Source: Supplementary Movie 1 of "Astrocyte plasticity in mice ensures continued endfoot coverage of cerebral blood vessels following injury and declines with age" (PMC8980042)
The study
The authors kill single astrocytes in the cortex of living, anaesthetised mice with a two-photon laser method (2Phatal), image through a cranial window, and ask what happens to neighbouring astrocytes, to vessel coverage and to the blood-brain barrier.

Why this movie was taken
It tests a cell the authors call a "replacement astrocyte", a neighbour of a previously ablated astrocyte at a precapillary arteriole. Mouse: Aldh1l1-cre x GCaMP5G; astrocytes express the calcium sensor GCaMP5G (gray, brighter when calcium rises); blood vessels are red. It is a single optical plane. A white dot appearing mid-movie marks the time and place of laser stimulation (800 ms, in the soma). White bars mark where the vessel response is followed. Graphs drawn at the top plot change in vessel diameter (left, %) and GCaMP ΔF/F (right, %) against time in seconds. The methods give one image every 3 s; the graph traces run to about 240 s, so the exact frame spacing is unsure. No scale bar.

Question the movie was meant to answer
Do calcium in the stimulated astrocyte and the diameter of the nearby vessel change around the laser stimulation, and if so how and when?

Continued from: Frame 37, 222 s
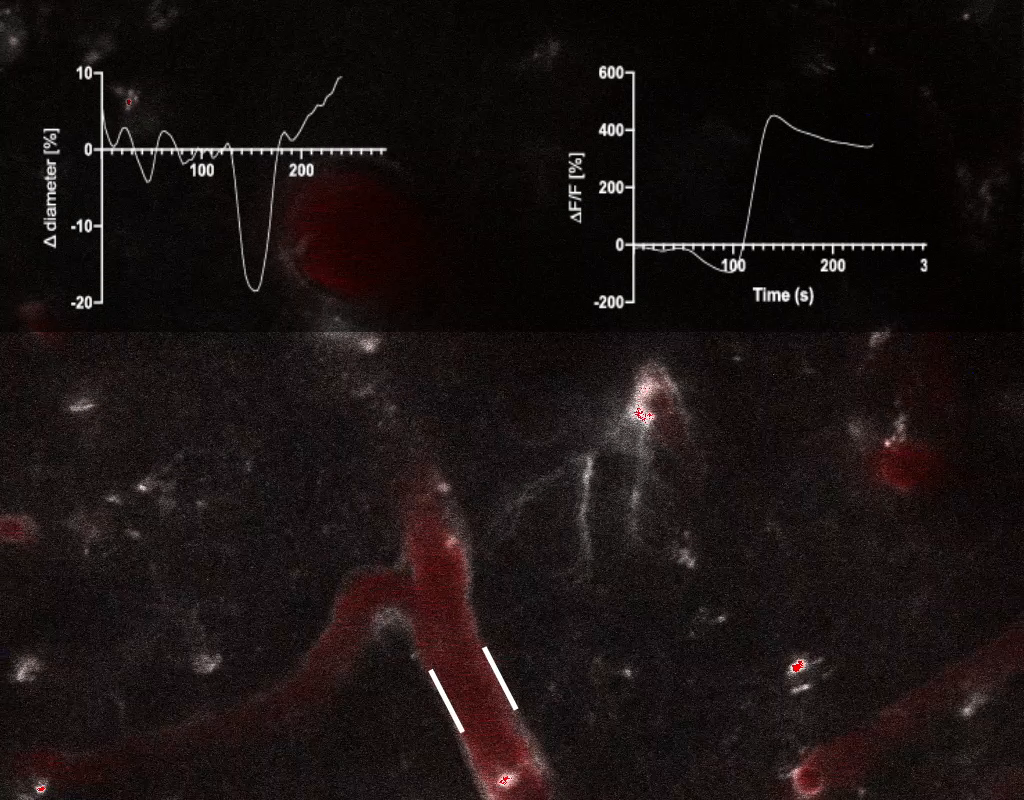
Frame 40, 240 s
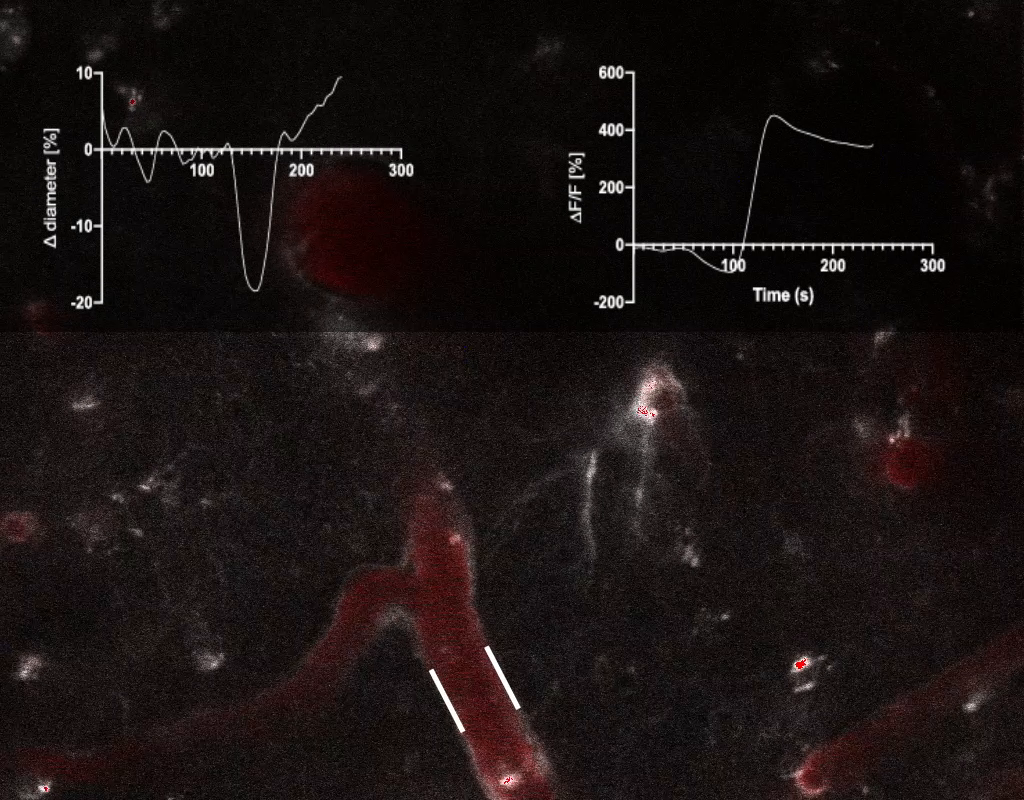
The gliovascular unit ends in the same state: the arteriole stays open and the stimulated astrocyte stays active. The lumen shows no renewed constriction, and the endfoot lining along the arteriole remains close to rest, so the mural cells are probably still relaxed. The diameter trace had already ended at about +9.5% while rising, so neither its peak nor any return to resting tone is recorded, and the tissue is still drifting.

The astrocyte's soma and main processes keep their strong GCaMP5G signal, and the presumed endfoot around the small vessel stays bright, only slightly below its peak. The thin branch toward the arteriole looks fainter, which could be local calcium falling or the slight tissue shift. A signal lasting about two minutes suggests continued calcium entry or impaired clearance, but laser-altered fluorescence remains possible in the saturated soma.

The astrocyte is thus left with high calcium near its stimulated soma and nearly resting calcium in the endfeet on the arteriole, while the vessel is no longer constricted. This supports local coupling at the endfoot, though one cell cannot prove it.

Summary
An astrocyte links a small vessel, probably through an endfoot, to a nearby arteriole through a thin branch. Endfeet line the arteriole, and mural cells in its wall set its diameter.

Before stimulation, the plotted arteriole diameter slowly cycles between about +5 and -4%, probably vasomotion. Local astrocyte calcium events occur spontaneously: fine processes and the adjoining endfoot lining light up at 25 s, and spots across the arteriole flare at 86 s. The target's plotted fall toward -100% is mostly a baseline or smoothing effect; its soma dims only modestly.

The dot appears by 123 s. By 129 s GCaMP5G has brightened along the main processes and fine branches, consistent with calcium spreading through the arbor by store release, laser-induced entry or both. Over the next 30 s the arteriole's endfoot lining brightens too, first where the branch reaches it, then at the branch point and beyond the measured segment.

The lumen begins to narrow at about 142 s, focally around the measured segment, reaching -18% on the plot, probably through mural cell contraction. It is back at its resting width by about 185 s, as the endfoot lining dims. The soma and main processes stay bright to the end. The plot then climbs to +9.5%, but the images show little clear widening.

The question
Yes, both change. Astrocyte calcium rises at the stimulation and stays high in the soma and main processes: branches are dim at 62 s, bright at 129 s, and the main processes still bright at 191 and 240 s. The arteriole narrows about 20 s after the dot and recovers within about 45 s. The 160 s frame shows the narrowed lumen and the brightened endfeet; by 191 s both have returned near rest. The plotted calcium peaks near 450% and ends near 340%.

The movie answers this partly. Order and direction are clear, but the plotted calcium rise begins before any brightening in the cell, the two plots are drawn at different paces, and frames are about 6 s apart, so exact delays are unsure. In the paper's other movie, an original astrocyte stimulated the same way also stays bright while its vessel constricts, by about 45% on the plot, and returns to near baseline. The replacement astrocyte's response thus has the same direction. Neither movie contains an off-target laser control, so neither proves that astrocyte calcium causes the constriction.

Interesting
1. Arteriole tone follows endfoot calcium, not soma calcium: the endfoot lining brightens and fades with the constriction while the soma stays bright. Endfeet may clear calcium independently, or the soma signal may be altered by the laser. I am fairly confident of the pattern, less of its cause. Buffering calcium in the endfeet alone, with an off-target laser control, would test whether it drives tone.

2. Endfoot calcium spreads along the arteriole beyond the branch's contact. It brightens slightly at the contact before narrowing, then elsewhere as the lumen narrows. Coupled endfeet may relay it, or constriction may trigger it through mechanosensitive channels; in slices, constriction evokes TRPV4-dependent astrocyte calcium [PMC7546852]. Confidence is moderate that it spreads, low on direction. Faster imaging with TRPV4 or gap junctions blocked would separate these.

3. The plotted late dilation may be a second phase or drift. The other movie's vessel returns to baseline without an overshoot. Confidence that it is real is low, since the lumen beside the segment hardly widens as the tissue slides. Longer, motion-corrected recordings with prostaglandin synthesis blocked would test it.

